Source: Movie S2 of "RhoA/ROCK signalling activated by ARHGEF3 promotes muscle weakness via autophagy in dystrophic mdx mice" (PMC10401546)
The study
The authors ask whether RhoA/ROCK signalling affects muscle function in Duchenne muscular dystrophy, using dystrophin-deficient mdx mice and 3D muscle engineered from mouse myogenic progenitor cells.

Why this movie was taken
It compares engineered mdx muscle rings given the ROCK inhibitor Y-27632 (10 µM) or vehicle (DMSO) from day 2 of differentiation and tested on day 5. Each ring of cells in Matrigel/fibrin is held around the pillars of a 3D-printed hydrogel cantilever and filmed from above with a digital microscope camera, with no fluorescent marker. Electric pulses (50 ms, 10 V/cm) are given at 1 Hz; pillar movement is tracked to calculate force. Conditions seem to be shown one after another; the last frame is labelled "MDX Y-27632". The first frame has no readable label; it is probably the vehicle ring, but this is unsure. No clock or scale bar is visible in the frames supplied, and playback speed is not stated.

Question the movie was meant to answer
How do the ring and pillars behave during electrical stimulation, and does this differ between treatments?

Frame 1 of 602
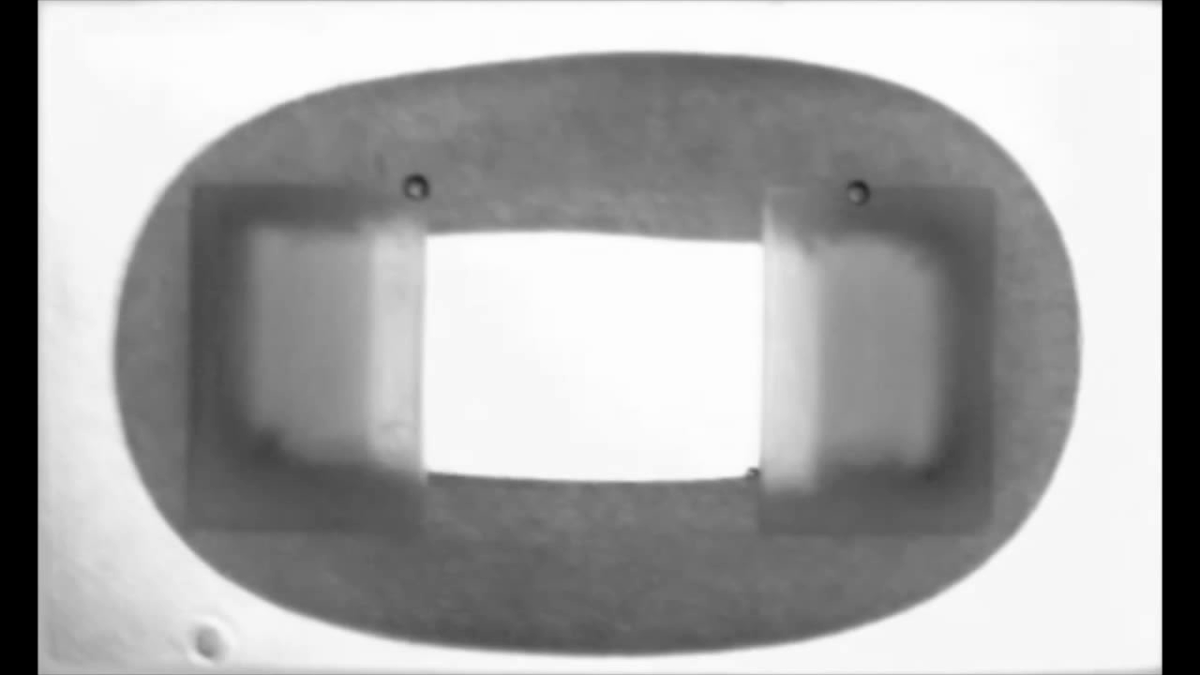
The mdx muscle cells have pulled together with their Matrigel/fibrin gel into one continuous, smooth-edged band that wraps both pillars, with two broad arms spanning the gap between them. By day 5 of differentiation many progenitors have probably fused into multinucleated myotubes, but transmitted light through this thick tissue does not resolve single cells or sarcomeres.

In skeletal myotubes generally, an electric pulse depolarises the membrane, the sarcoplasmic reticulum releases calcium, and calcium binding to troponin lets myosin pull on actin. If enough myotubes shorten together along the arms, the pillars should bend toward each other and spring back as calcium is pumped away, so their movement reports force. Without dystrophin, these cells lack a key link between the cytoskeleton and the matrix. ROCK acts on a different layer: it promotes non-muscle myosin activity and actin tension, and can influence myoblast differentiation. Y-27632 given from day 2 could therefore alter resting tension, myotube maturation or twitch force.

The ring is intact and holds both pillars, with no visible tear or thinning in either arm. One frame cannot show whether it is at rest or mid-twitch, or how much it pulls; it is probably the vehicle ring, though unlabelled.

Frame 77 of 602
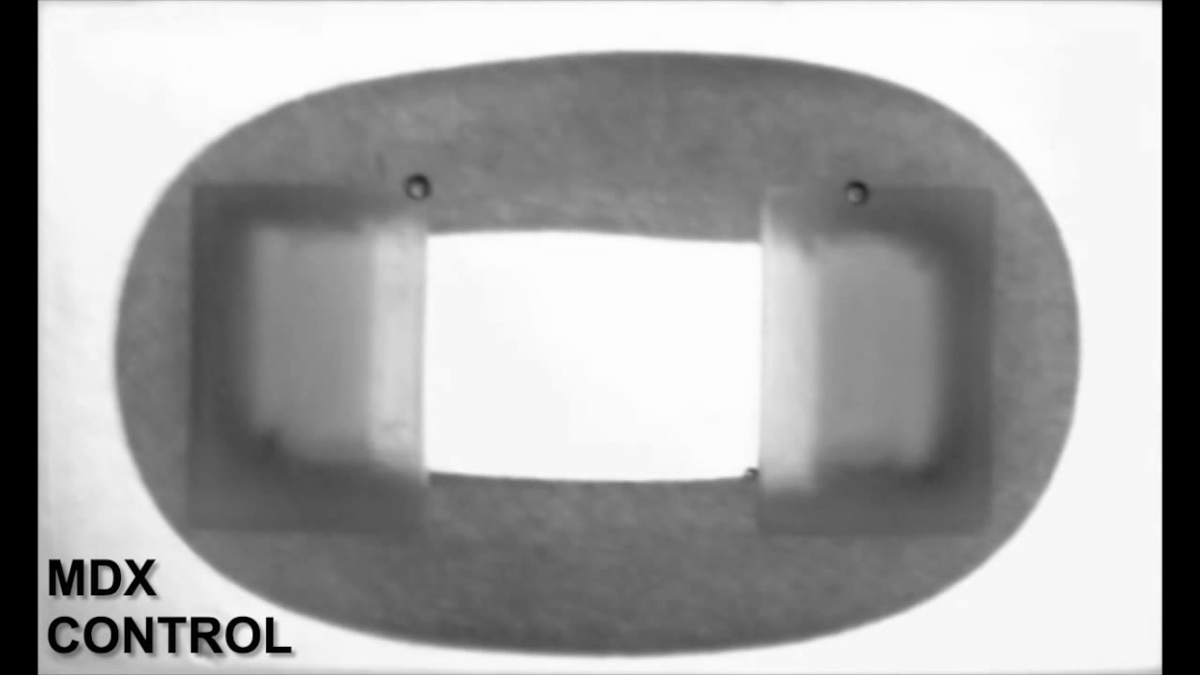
The control mdx ring pulls its pillars together in its first contraction. Until about frame 65 the picture appears to be held as a still while the title comes in, so that stretch says nothing about resting tension. Once the tissue is live, both inner pillar edges, the small dark spots beside them and the ends of the ring begin moving inward near frame 73, and by the current frame the gap has narrowed by about 0.6%.

The two sides shift in opposite directions while the surroundings stay put, which fits shortening of the arms and not drift of the sample, which would carry both pillars the same way. A start this abrupt suggests that many myotubes are being activated together, with calcium switching on their sarcomeric myosin; slow tightening of the gel by non-muscle actomyosin would take much longer. The pull is small, and no release has been seen yet.

The label now confirms this is the control ring, presumably DMSO-treated, so it sets the baseline for Y-27632.

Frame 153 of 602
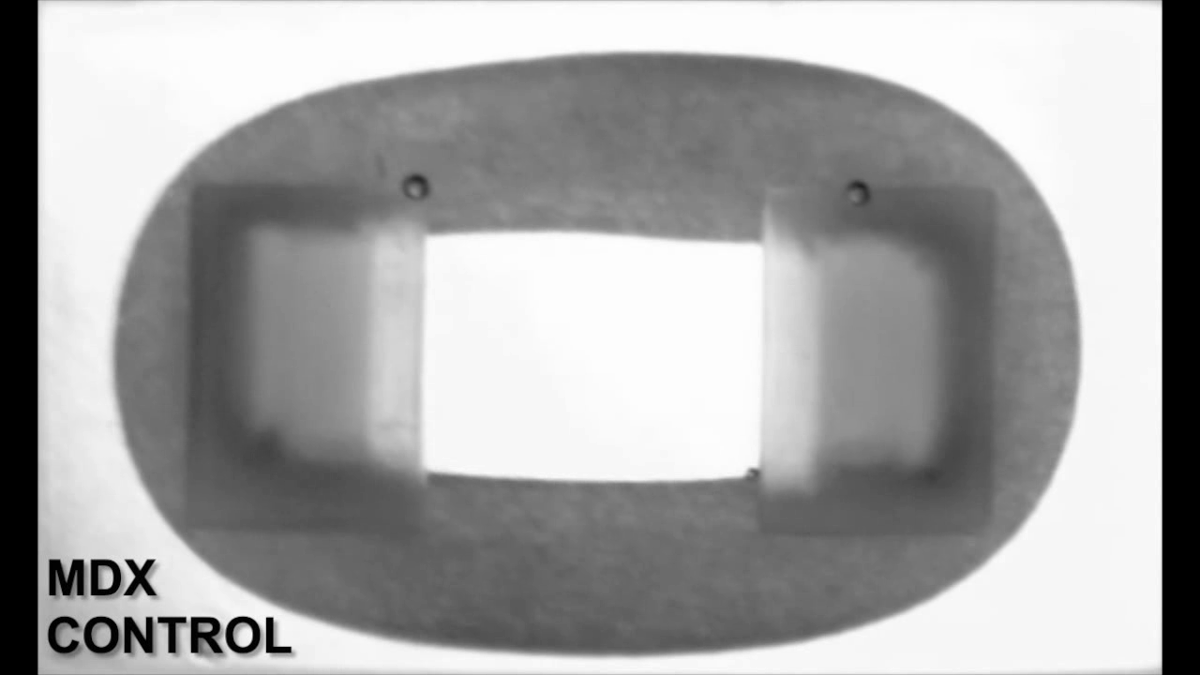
The control mdx ring releases its first pull and then contracts twice more, so it is twitching repeatedly. The pillars are mostly back out by frame 85. The arms shorten again, deepest near frames 105 and 137, each time narrowing the gap by about 0.6–0.7%, and have let go by about frame 145. By the current frame the ring is at rest.

Successive pulls lie roughly 30 frames apart, which would be 1 Hz at an assumed 30 frames per second, so the myotubes are probably following the electrical pulses, though no pulse is marked. In skeletal myotubes generally, relaxation follows when SERCA pumps calcium back into the sarcoplasmic reticulum and troponin–tropomyosin again blocks myosin binding; the bent hydrogel pillars then probably spring back and re-stretch the arms.

The gap reopens to close to the same width between pulls, so the twitches do not fuse and no lasting tension builds up. The movement is small but repeats in the same direction on both sides, which makes it real muscle shortening and not measurement scatter.

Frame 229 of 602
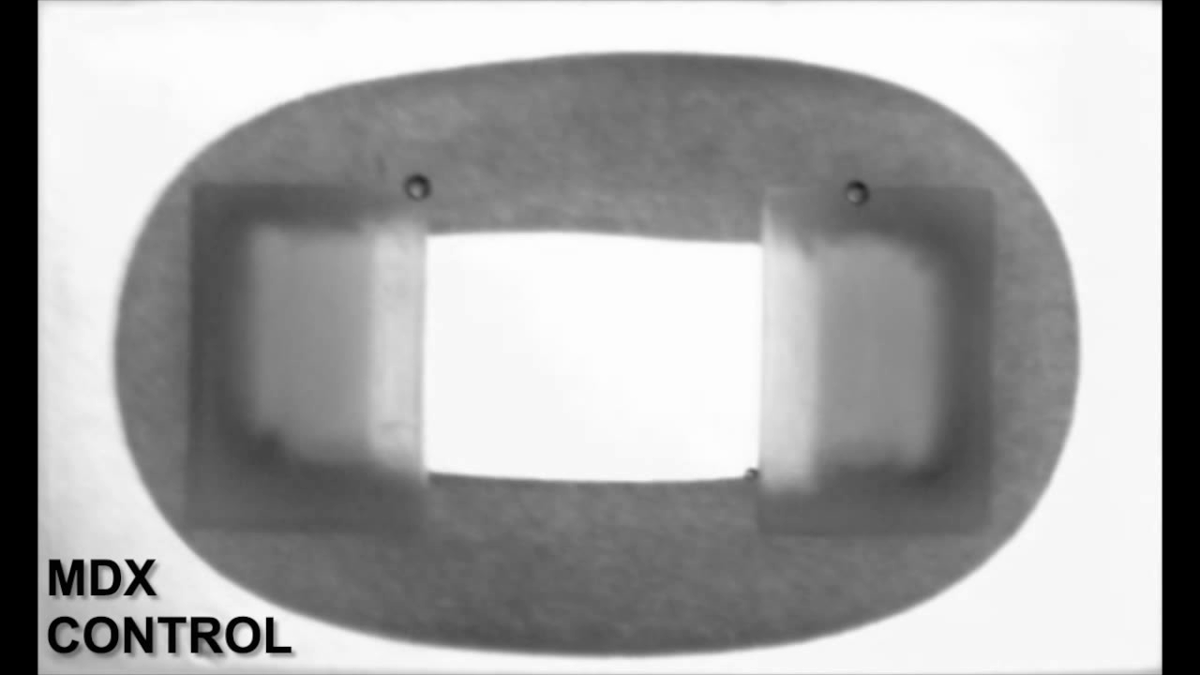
The control mdx ring keeps twitching at the same pace and is now in its sixth contraction. The arms pull the pillars inward near frames 165 and 195–199, let them return between, and are pulling again in the current frame. Each of these narrows the gap by only about 0.5–0.7%; the spots on the arm beside the pillars draw together by a similar fraction.

The regular spacing of about 30 frames strengthens the case that each pulse excites the myotubes, and a release before every new pull rules out slow gel tightening. In general, so steady a response needs the membrane to recover and calcium to be returned to its store between pulses, so excitation–contraction coupling is at least working in these dystrophin-deficient cells.

The pull nevertheless stays weak. Few myotubes may be mature and aligned, less calcium may be released per pulse, or force may pass poorly to the matrix without dystrophin; the movement of the pillars cannot separate these. The beats vary a little in depth, but by an amount close to the measurement limit.

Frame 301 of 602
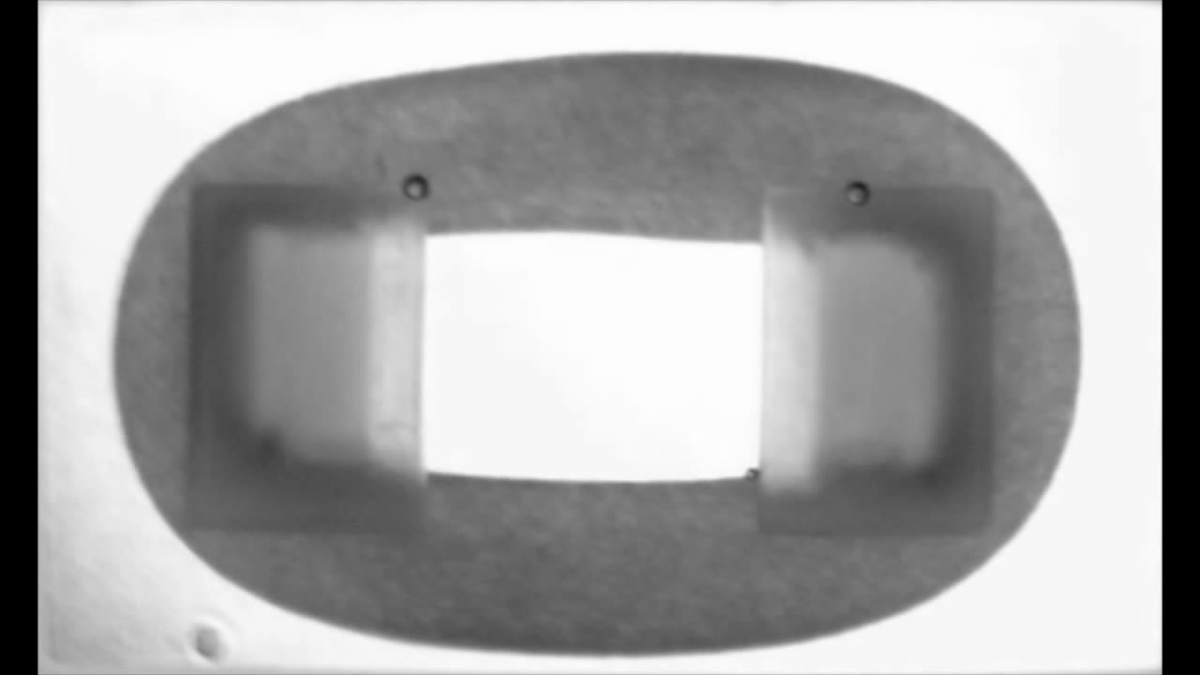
The control mdx ring relaxes, twitches twice more and relaxes again, making eight beats in its sequence. The pull from frame 229 is gone by about 235. The arms shorten again near frames 257 and 285, narrowing the gap by about 0.6% and 0.9%, and have largely let go by about 295. Between beats the myotubes have probably cleared their calcium and released their cross-bridges, letting the bent pillars re-stretch the arms.

Across all eight beats the pull averages about 0.6% of the gap, with no decline from first to last. The contractile machinery and calcium stores therefore cope with this short run of pulses, and weakness here looks like a low force per beat, not fatigue.

The ring returns to about its earlier resting length, with no visible creep or tear, so the matrix holds. The label has faded, but the same outline and spots show this is still the control ring, and about 0.6%, with a range of roughly 0.5–0.9%, is the baseline for Y-27632.

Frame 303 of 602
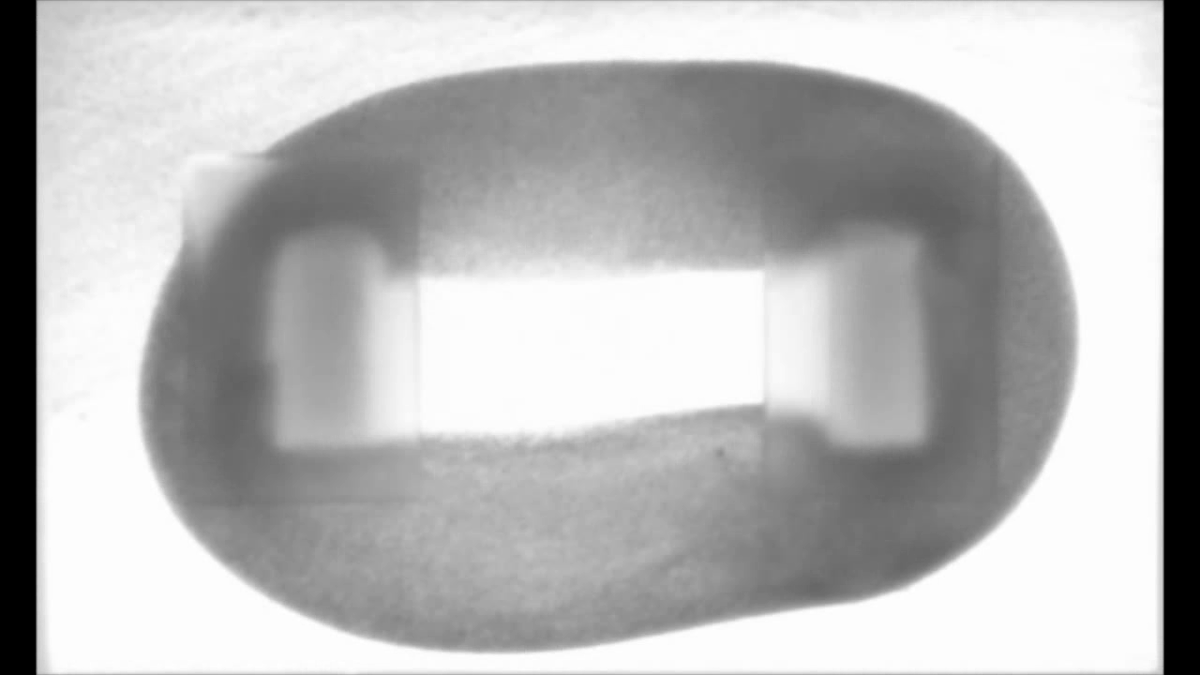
The movie has cut to a different mdx ring, so nothing in this change of shape is a contraction. It is probably the Y-27632 ring, going by the final label, though no label is readable here. The cells have again gathered the gel into a continuous band around both pillars, so this tissue also compacted and stayed intact to day 5.

Its arms look roughly a fifth broader than the control's, and they narrow the central opening while the pillar gap stays nearly the same. The band is also lopsided, leaving one pillar corner exposed. ROCK inhibition could produce broader arms by weakening the actomyosin tension that compacts the gel, but uneven casting, a difference in cell number or seating on the pillars could do the same, and tissue depth is hidden.

One still gives no twitch or resting force. The test is whether this ring's pillars move more than the control's average of about 0.6% per beat, measured against its own rest position.

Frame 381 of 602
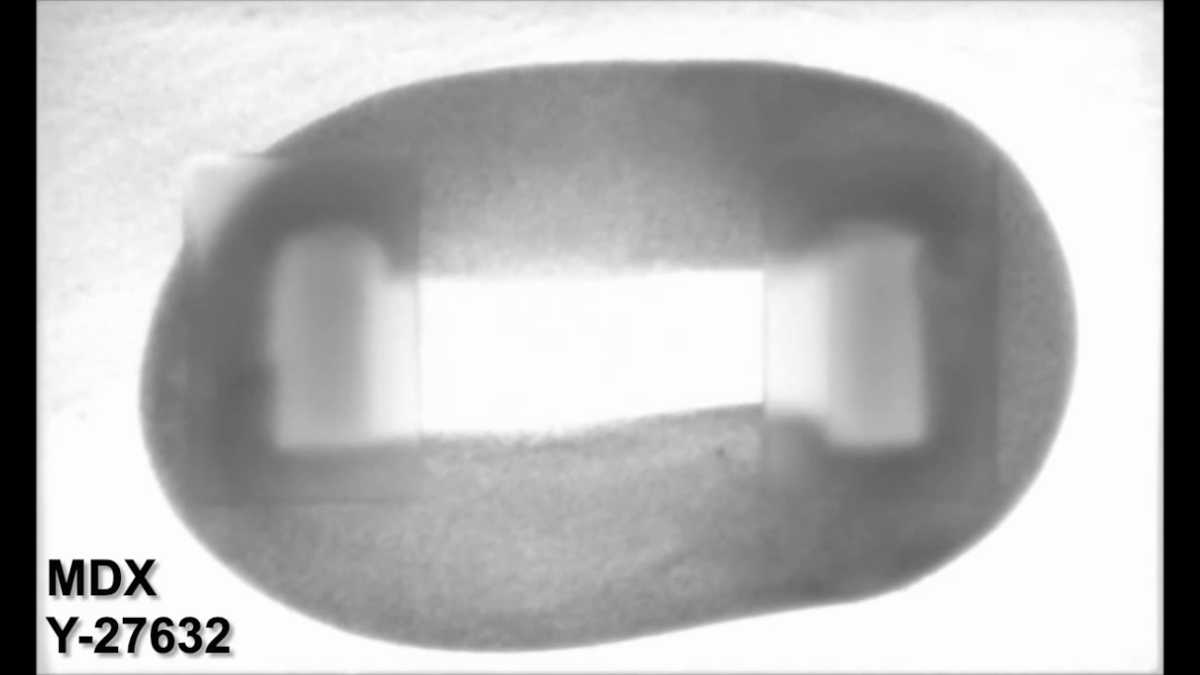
The Y-27632-treated ring makes its first contraction and is partway through relaxing. The label now confirms its identity. The picture appears to be held as a still under the title until about frame 361, so that stretch carries no information about resting tension. Both pillars and both ring ends then move abruptly inward at frame 371, and the gap is about 1.3% narrower by frame 375. By the current frame roughly two thirds of that pull has been released.

The speed of the pull fits a skeletal twitch, with calcium switching on sarcomeric myosin in many myotubes at once. In skeletal muscle generally this step runs through troponin and does not need ROCK, so it is no surprise that contraction survives the inhibitor. The slower release probably follows calcium clearance and cross-bridge detachment while the pillars re-stretch the arms.

This single beat moves the pillars about twice as far as the control's average, and further than any control beat. It is one ring and one beat, so it is only the first hint that the treated tissue shortens more.

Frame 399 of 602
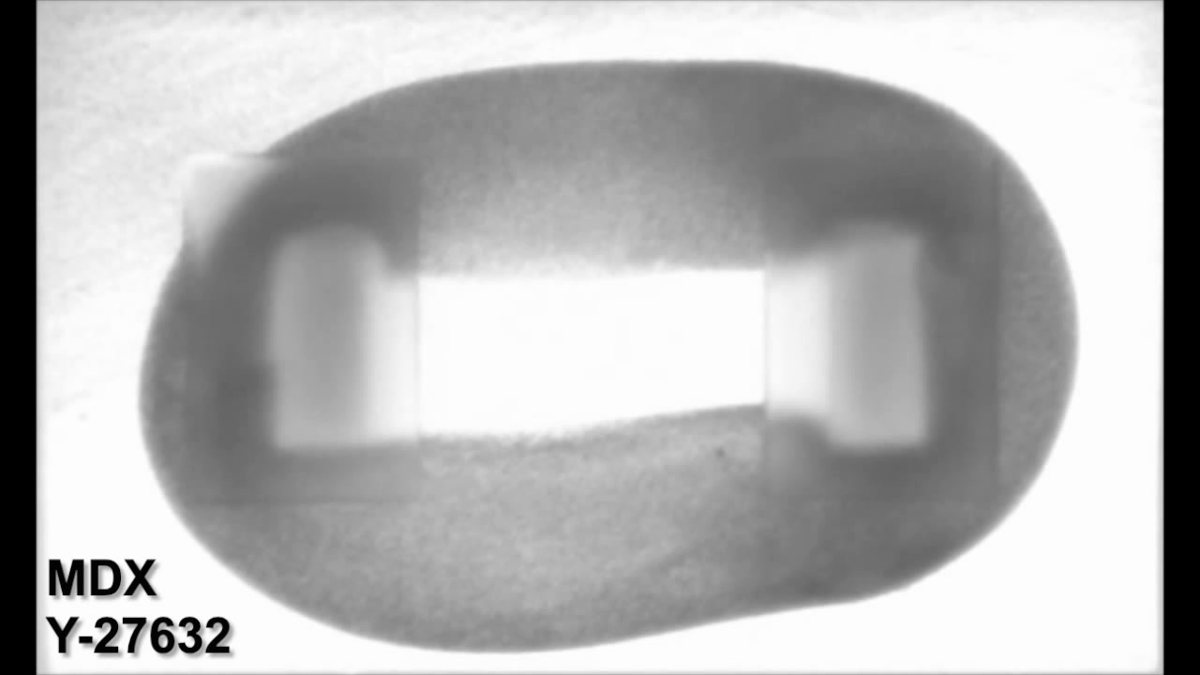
The Y-27632-treated ring finishes releasing its first twitch and comes to rest. The pillars move apart by a further 0.5% or so of the gap, nearly all of it by about frame 387, and the ring then stays close to its resting length to the current frame.

The last part of the release is slower than its start, as expected when the remaining calcium is taken up and the final cross-bridges let go, with the elastic pillars and the tissue's own viscosity probably setting the tail. The gap is back to the width it had before the pull, so the twitch leaves no residual tension and passive and remaining actomyosin tension again balance the pillars.

The stillness here is the pause between beats and is no sign of failed stimulation. About 28 frames have passed since the pull began, close to the control's 30-frame cycle, so another contraction is due if this ring is paced at the same rate.

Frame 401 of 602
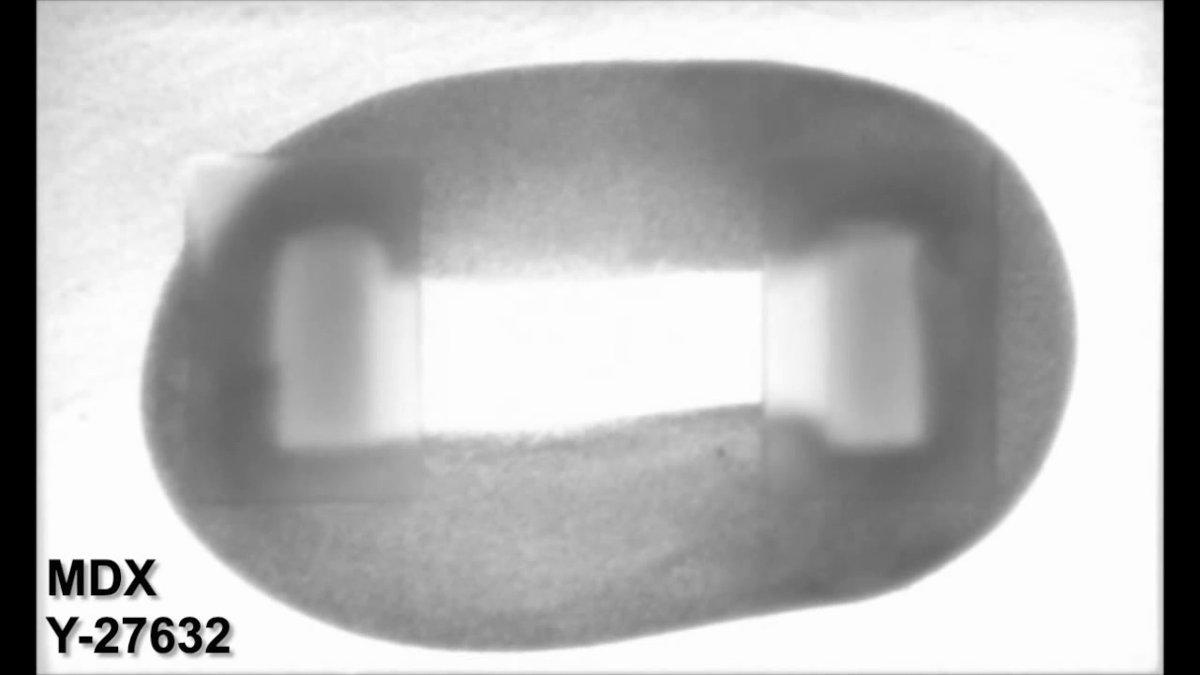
The Y-27632-treated ring starts its second contraction, 30 frames after its first began. Over two frames the inner pillar edges move toward each other and both ring ends follow inward, narrowing the gap by about 1.1%. Opposite shifts on the two sides mean the arms have shortened; drift would carry both pillars the same way.

That abruptness fits a twitch, with calcium release switching on sarcomeric myosin in many myotubes at once. Non-muscle actomyosin generally builds tension over seconds to minutes, so it is an unlikely source if playback is near real time. The interval matches the control's beat, so both rings are probably driven by the same 1 Hz pulses, though none is marked.

Even at this early point the pull exceeds the deepest control beat, about 0.9%, and is nearly twice the control's average. The treated myotubes therefore shorten the arms more per beat, unless softer pillars explain it.

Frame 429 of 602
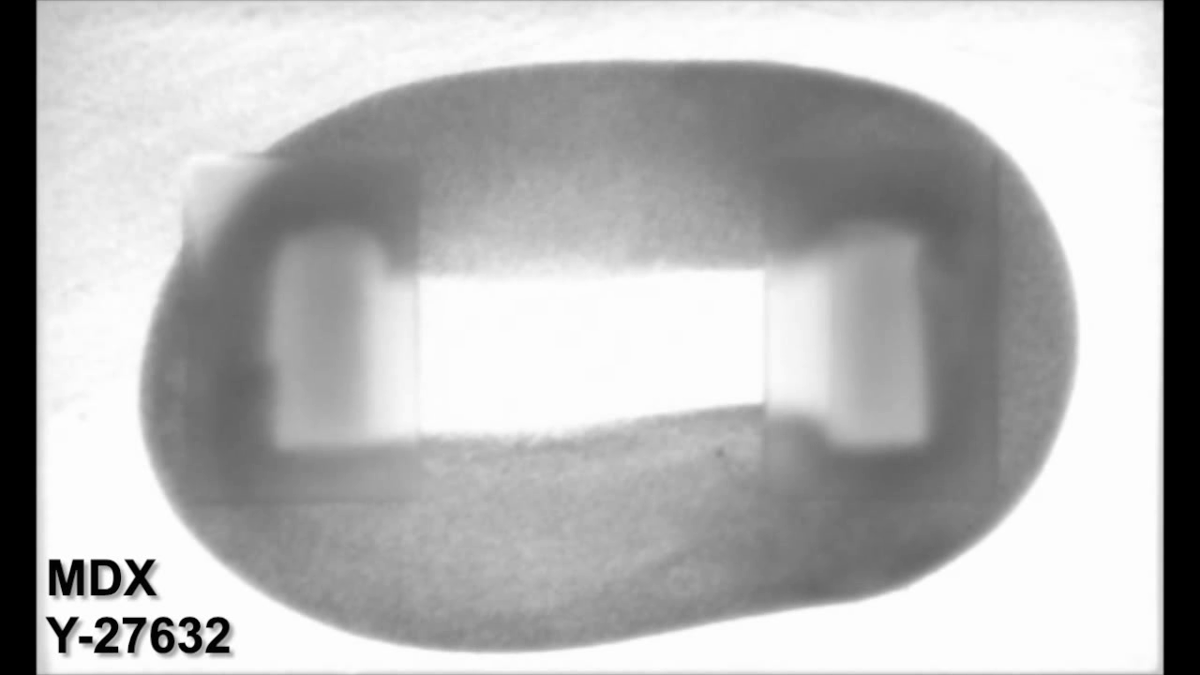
The Y-27632-treated ring reaches the peak of its second contraction and relaxes. The arms keep shortening until about frame 405, when the gap is about 1.4% narrower than at rest, and then begin to let go at once: about 60–65% of the pull is left at frames 407–409, a third at 411 and little more than a tenth by 413. The last trace fades over the following ten frames or so, and the ring stays at rest to the end.

A fast rise, brief peak and slower release fit a skeletal twitch. In such muscle, calcium rises quickly, but relaxation must wait for SERCA to clear it and cross-bridges to detach; the elastic pillars then probably re-stretch the arms. The return to baseline argues against gel tightening or ROCK-dependent tension. At roughly 30 frames per second, an assumed rate, the whole event fits well within one 1 Hz cycle.

The peak is about twice the control's average beat and close to this ring's first one. The larger pull is therefore repeatable in this ring, though its cause is not shown.

